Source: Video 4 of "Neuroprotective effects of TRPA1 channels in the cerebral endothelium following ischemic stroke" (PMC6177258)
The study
The authors made a mouse line, Tek:Gcamp6f, in which Cre driven by the endothelial Tek promoter switches on the calcium biosensor GCaMP6f. They use it to record calcium signals in the endothelium of intact arteries, and ask how TRPA1 channels in brain arteries respond to low oxygen.

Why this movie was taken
It is part of the basic description of the new mouse line, which was imaged in several types of artery. This one is a pulmonary artery, cut open lengthwise and pinned flat with the endothelium facing up (en face), in warm (37°C) saline gassed with 21% O2. No drug or stimulus is mentioned. EGTA-AM (calcium chelator) and CPA (blocks calcium uptake into internal stores) were not used. Single grayscale panel: GCaMP6f fluorescence, brighter when calcium rises. The printed clock runs from 00:00 to 00:29, read as seconds. No scale bar; the general methods give a 512 × 512 pixel field at 0.27 µm per pixel (about 138 µm wide), recorded at 30–55 frames/s.

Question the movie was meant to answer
Does calcium fluorescence in the pulmonary artery endothelium change over time without added stimulus, and if so where, how far and for how long?

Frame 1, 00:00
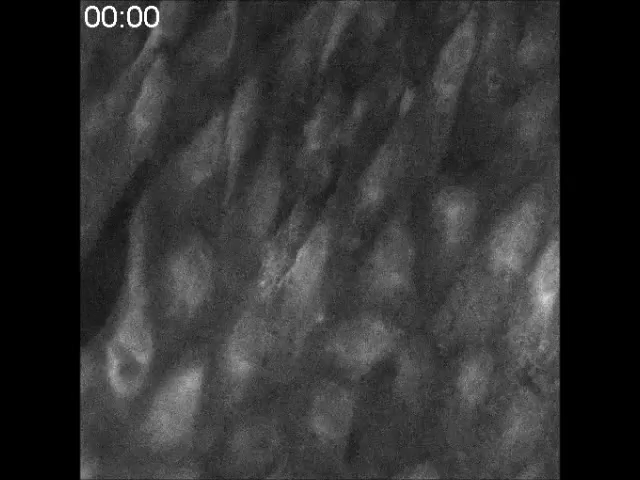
The endothelium lining this opened pulmonary artery is a single sheet of thin cells, most of them elongated along one shared slant, probably the former direction of blood flow. Endothelial cells keep cytosolic calcium low by pumping it out across the plasma membrane and into the endoplasmic reticulum. In other endothelia, brief openings of IP3 receptors on that store, or of TRP channels at the surface, produce local calcium rises that can stay put or spread as waves, and these drive nitric oxide production and potassium channels that relax the underlying muscle. With no EGTA-AM or CPA, buffering and store refilling are left intact, so the movie asks whether such signals arise without added stimulus, and how far and long they run.

At the start most cells glow dimly and fairly evenly, consistent with low calcium. One cell at the right edge is clearly brighter, with a hot spot in its body, and may already be signalling. A cell at lower left has a bright rim around a dark oval, probably a nucleus that excludes GCaMP6f. A single frame cannot separate calcium from differences in sensor expression, cell thickness or focus, so each cell's later change against its own baseline is what will count.

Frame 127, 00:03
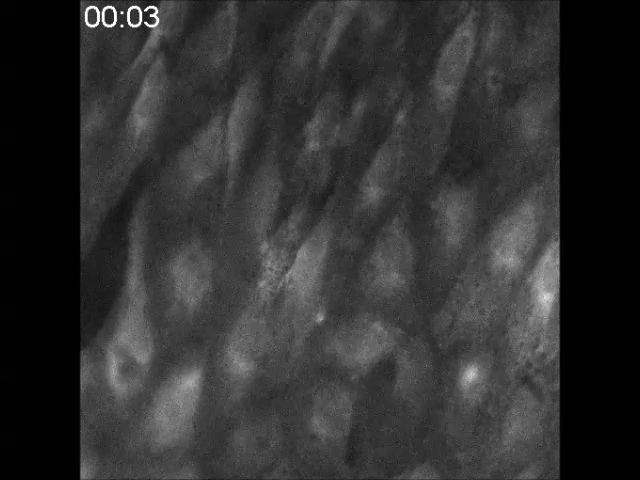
Calcium signals are arising without added stimulus, and so far they stay local. The strongest comes almost at once: upper right of centre, GCaMP6f flares along about 7 × 3 µm of a thin cell, peaks near 0.2 s at roughly three times baseline, and is half gone 0.3 s later. In the lower right, one endothelial cell that had been nearly steady for about three seconds abruptly develops a bright spot in its body, roughly 5 µm across, within about half a second. Adjacent cells stay at baseline, so calcium has not visibly passed between cells; the newer spot may be a confined event or the start of a wave.

A smaller site, about 3 µm wide at the lower tip of a central cell, flickers on and off several times in the first 2.5 s, then brightens and holds from about 00:03. Repeated firing at one fixed place suggests a channel cluster, probably IP3 receptors on the endoplasmic reticulum or TRP channels at the surface; with stores intact, the movie cannot separate them.

The right-edge cell keeps its hot spot without a clear transient, so my suggestion that it was already signalling is now weaker.

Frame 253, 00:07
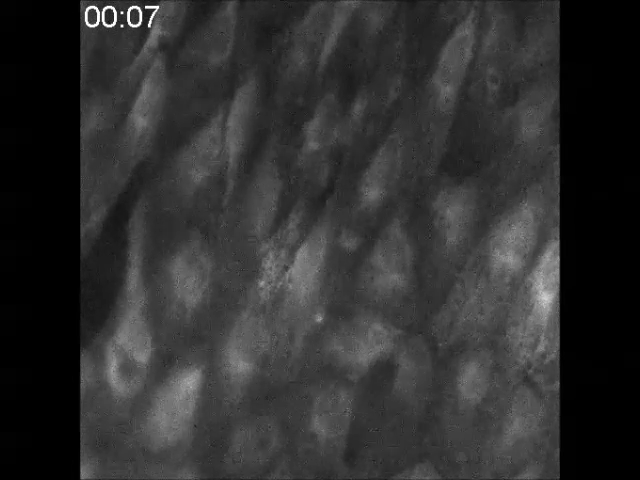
Calcium release stays confined, and one site has now fired twice. Upper right of centre, the flare seen at the start recurs at 00:05, again about 7 × 3 µm, about twice to three times baseline and lasting about half a second, centred within half a micrometre of the first. That is strong support for a fixed channel cluster that reopens. The lower-right cell's spot is largely gone by 00:04, and no neighbour brightens after it, so it did not start a wave. So fast a decline suggests that the channels closed and calcium was diluted by diffusion, bound by buffers and pumped away before it could recruit more release sites.

The site at the central cell's lower tip dims by more than half late in 00:05, then recovers by 00:06 and persists. The tissue barely moves, so reopening explains this better than a shift. Along that cell's thin upper-left margin, GCaMP6f rises by about 40% near 00:04 and fluctuates until about 00:07 over a strip roughly 7–13 µm long, showing that one cell can hold several active places.

A cell right of centre shows a weak, brief rise near 00:06. By 00:07 a faint new patch, about 5 µm across, appears beside the central cell. These scattered, unsynchronised events suggest that each site fires independently.

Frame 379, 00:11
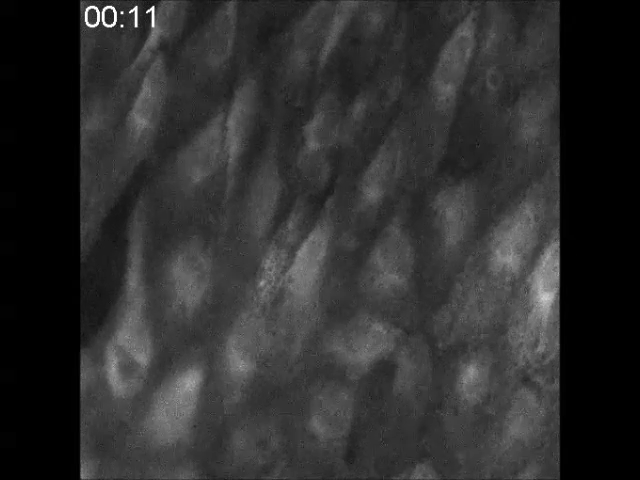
Local calcium signals keep arising without spreading, but they do not all last equally long. The site at the central cell's tip goes dark just after 00:08 and stays dark through 00:11, its longest silence so far, so its channels have probably closed. The faint patch beside that cell fades over about two seconds. Just after 00:08 a corner of the mottled cell lying above the lower-right cell flashes over about 8 × 5 µm, to roughly twice its baseline, and is gone in about half a second. The lower-right cell stays at baseline for more than a second afterwards.

Near 00:10 three distant places brighten almost together. A patch about 8 × 5 µm beside an upper-left cell rises to more than twice baseline and is lost within roughly a second. At the bottom edge one spot lasts about a second from 00:09, and a second, about 7 µm away, follows until 00:11. The lower-right cell that fired at 00:03 develops a hot spot that flickers on through 00:11, which fits repeated channel opening.

Cells between these sites do not brighten, so a travelling calcium wave is unlikely. The near-coincidence may be chance, but it tempers my suggestion that every site fires independently.

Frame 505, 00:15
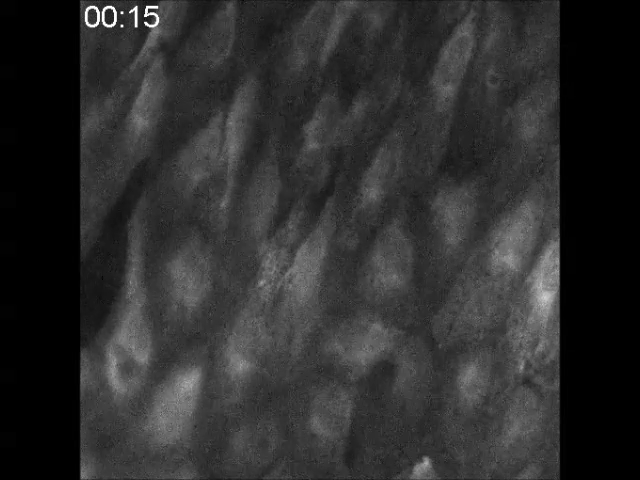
Local calcium release is now more frequent, and for the first time a rise extends along much of a cell. In a narrow, elongated upper-left cell, a small spot appears late in 00:11, a stronger one lights the lower tip at 00:12, and by about 0.4 s later GCaMP6f is raised along some 25 µm, strongest near the tip, where it nearly doubles. The rise then subsides over two seconds or more. Its flanking cells change by no more than about 3%, so calcium spread within the cell, by diffusion or by recruiting further release sites, but did not visibly cross into its neighbours.

Upper right of centre, the site that fired at the start and at 00:05 flares again at 00:12 and 00:13, within about 2 µm of the same place, each over about 7 × 3 µm. Another spot, below the upper-right cell, appears at 00:12, fades, and returns briefly late in 00:13. Beside the lower-left bright cell, a larger flash, about 6 × 4 µm, comes and goes within about a second, and the upper-left patch that fired at 00:10 fires more weakly. The lower-right cell's signal fluctuates, then fades by 00:13 after about three seconds, favouring repeated opening over one long release.

The bottom-edge site becomes active late in 00:14 and is bright at 00:15, so its channels can reopen after several quiet seconds. The staggered timing makes the near-coincidence at 00:10 more likely to have been chance.

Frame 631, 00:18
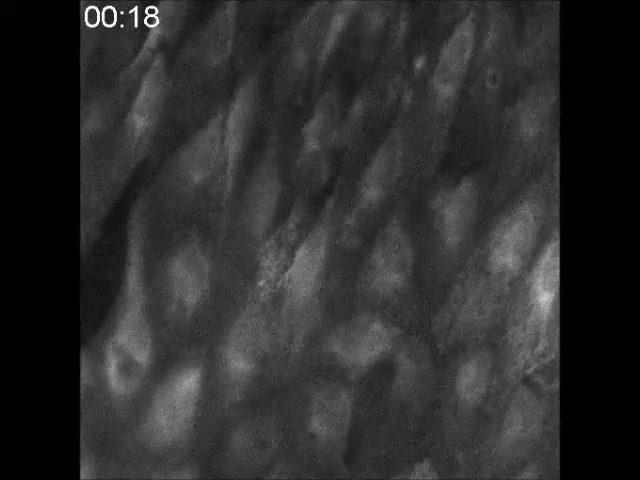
Calcium release remains active and confined, and the largest event is a further firing of the lower-right cell that signalled at 00:03 and from 00:10. Its body brightens to about twice baseline over a patch about 6 × 4 µm, peaking late in 00:15, then declines to near baseline late in 00:17. The abrupt rise and slower fall fit channel opening followed by calcium clearance. The rise has nearly vanished 6 µm from its centre, and no front leaves it.

To its right, a granular cell near the right edge becomes a new, strongly active site: after a flicker late in 00:14, a patch about 5 µm wide doubles in brightness and stays up, fluctuating, until about 00:18. A spot at the lower tip of the mottled cell above the lower-right cell lights at 00:17 and is gone soon after 00:18; it is too late and too separate to look like a spreading front. Upper right of centre, the repeatedly firing site flares again at 00:18. The bottom-edge site dims, recovers and dims again, which supports channels reopening at a fixed place.

Beside the upper-right cell, another small spot flickers on at 00:16, goes nearly out, returns at 00:17 and then climbs to a lasting plateau by 00:18. That stepwise start fits channels opening in bursts and then staying active. The data still cannot separate store release from surface entry.

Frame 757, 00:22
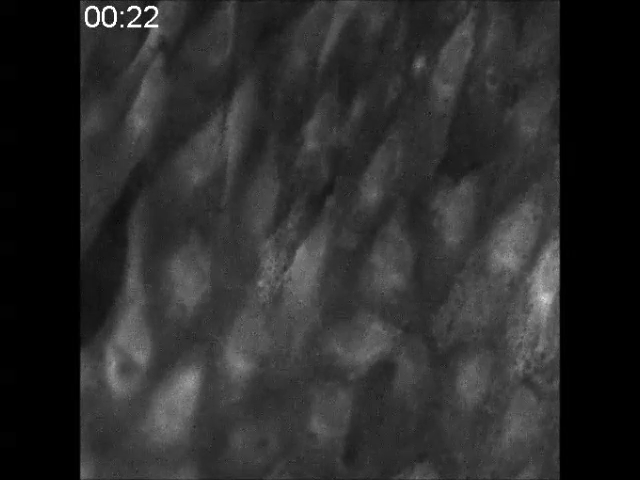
The endothelium enters a quieter spell but not a silent one: from about 00:19 to 00:22 the area with raised GCaMP6f falls to about a third of what it was in the previous four seconds, close to its level at the start. Most cells hold a steady, low glow, and no spreading wave appears. The lower-right cell that had fired repeatedly stays near baseline, so its release is intermittent. Its channels have probably closed while pumps hold calcium low, but the movie cannot show whether the quiet reflects store refilling, channel recovery or chance.

Activity continues at scattered sites. A patch about 5 µm wide near the top of the field flashes to about twice baseline at 00:19 and is gone within half a second. The granular site near the right edge is raised again from 00:19 to 00:21. The bottom-edge site brightens over the same period, but to only about a quarter of its 00:15 peak, and the site upper right of centre gives one weak flare late in 00:20. None recruits neighbouring cells.

The small spot beside the upper-right cell has now lasted about six seconds, fluctuating by roughly a tenth but never going out. The tissue around it neither shifts nor changes focus appreciably, so sustained or very frequently repeated local calcium entry or release is likelier than a static structure.

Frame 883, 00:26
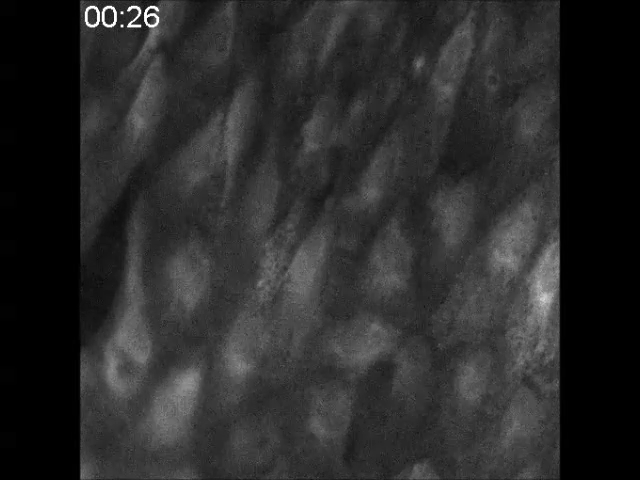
Most of the endothelium stays quiet from 00:22 to 00:26, with no wave crossing the sheet, but a few sites fire strongly. The granular site near the right edge is the most active: a patch about 5 µm wide nearly doubles in brightness through 00:23, dips, rises again in 00:24 and falls almost to baseline in 00:25, then flickers on once more at 00:26. Such fast fluctuation at one place fits channels opening and closing there while adjacent cells stay at baseline.

The narrow upper-left cell that had lit along its length at 00:12 fires again at its lower tip late in 00:24, to about twice baseline over some 5 µm, and a fainter rise of roughly 10–15% remains along the cell a second later. Its tip therefore seems to be a recurring start site. A patch at the left edge flashes in 00:25.

The bottom-edge site gives only a weak rise near the end of 00:24, under a fifth of its 00:15 peak. The lower-right cell shows no further release, so its silence now lasts about nine seconds; what keeps its channels closed is unknown.

The spot beside the upper-right cell has now lasted about ten seconds, far longer than the other events, and keeps fluctuating, which favours sustained local calcium.

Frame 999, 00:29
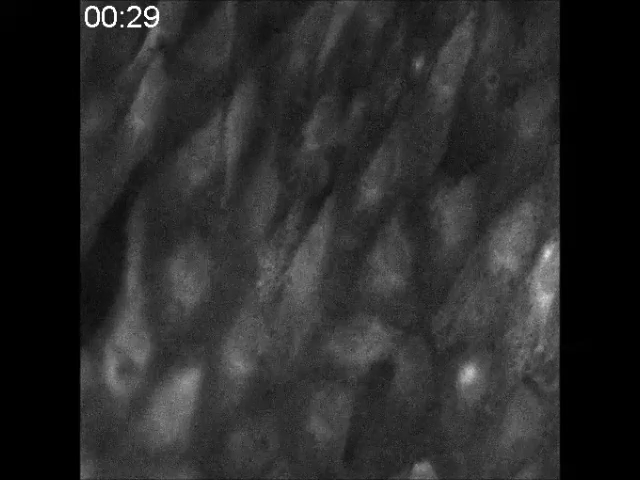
The quieter spell ends with fresh local calcium release at several sites. In the last half second the lower-right cell that fired at 00:03, 00:10 and 00:15 brightens again over about 6 µm of its body. After roughly 12 s near baseline its release machinery still works, so the silence was a pause, perhaps store refilling or channel recovery. A small spot about 11 µm away flashes twice from late in 00:27 and fades before this cell fires more than a second later, so no continuous front links them. The movie ends before any decline or late spread could be seen.

The right-edge cell now shows its first clear change: a second hot spot flickers in 00:28 and is bright by 00:29 near its upper end, about 13 µm from the steady one, suggesting a separate release or entry site. The bottom-edge site rises strongly from late in 00:26 and stays raised to the end, while the granular site near the right edge keeps fluctuating. A spot about 5 µm from the persistent one near the upper-right cell lights through 00:28 and is gone late in 00:29, so that area is active rather than merely static.

Over 30 s, calcium rises arise without added stimulus. Most are 3–8 µm long and last 0.3–3 s, some for longer; several recur at fixed sites, one spread about 25 µm within a narrow cell, and no intercellular wave is seen.

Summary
The endothelium of this opened pulmonary artery holds cytosolic calcium low, probably by pumping it out and into the endoplasmic reticulum, and scattered sites break that baseline with brief, local rises. About 40 spots, some sharing a cell, brighten at least once, and a few do so repeatedly. A site upper right of centre flares at 00:00, 00:05, 00:12, 00:13 and 00:18, staying within a few micrometres of one place and reaching two to three times baseline. The lower-right cell fires at 00:03, from 00:10 to about 00:13, at 00:15 and at 00:29, over about 6 µm of its body. The central cell's tip site is active until 00:08, then silent. The bottom-edge site brightens near 00:10, strongly at 00:15, weakly at 00:19 and strongly again from late in 00:26. A granular site near the right edge flickers from 00:14 to the end. Activity peaks between about 00:11 and 00:19, falls to about a third to a half from 00:19 to 00:26, then recovers. In one narrow cell a rise at 00:12 extends along about 25 µm, but neighbours never visibly follow. Recurrence at fixed places suggests channel clusters that reopen, either IP3 receptors on the store or TRP channels at the surface; the movie cannot separate them. In mouse pulmonary arteries with stores blocked, TRPV4 channels alone produce local calcium entry, and such entry activates nitric oxide synthase (PMC8448527).

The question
Yes: calcium fluorescence changes without added stimulus, at scattered sites within individual cells. Most rises are 3–8 µm long and last about 0.3–3 s; the longest-lived spot lasts over 12 s and the widest rise runs about 25 µm within one cell. None visibly crosses into a neighbour. The central tip site is bright at 00:07 and gone by 00:15; the bottom-edge site is bright at 00:15, dim at 00:22 and bright at 00:29; the lower-right cell is lit at 00:29 but not at 00:22. The tissue barely moves or changes focus, so these are not movement effects; the general slow dimming, about 15%, is probably bleaching. The mesenteric artery movie from the same mouse line shows far larger, elongated rises, so the sensor can report them. The answer is clear for occurrence and place, and good for size and duration within this field, but the last events are cut off. One 30 s field cannot exclude rarer waves or show how typical this is.

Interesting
1. A few sites do much of the signalling. The site upper right of centre, the lower-right cell, the bottom-edge site and the granular right-edge site fire repeatedly while most others fire once or a few times, which could mean specialised, sensitive cells. Fairly sure of the pattern, unsure of its cause. Longer recordings with automated event detection, then receptor or channel staining of the same cells, would test it.

2. One spot beside the upper-right cell, absent at 00:15, flickers on twice from 00:16, reaches a plateau by 00:18 and remains at 00:29, far outlasting most events. Its stepwise start and continuing fluctuation, in tissue that holds still, favour sustained calcium entry or release, perhaps at a projection toward muscle, over a structure moved into focus. Moderate confidence. Removing external calcium, with a calcium-insensitive marker, would tell.

3. The narrow upper-left cell lights along about 25 µm at 00:12, while most sites stay confined, and its tip fires again at 00:24. Local entry can be amplified by IP3 receptors into wider signals in other arteries (PMC6692577), so this cell may have crossed that threshold. Sure of the spread, unsure of the mechanism. Store depletion with CPA, IP3 receptor block and TRP channel block, imaged for longer, could tell amplification from diffusion.

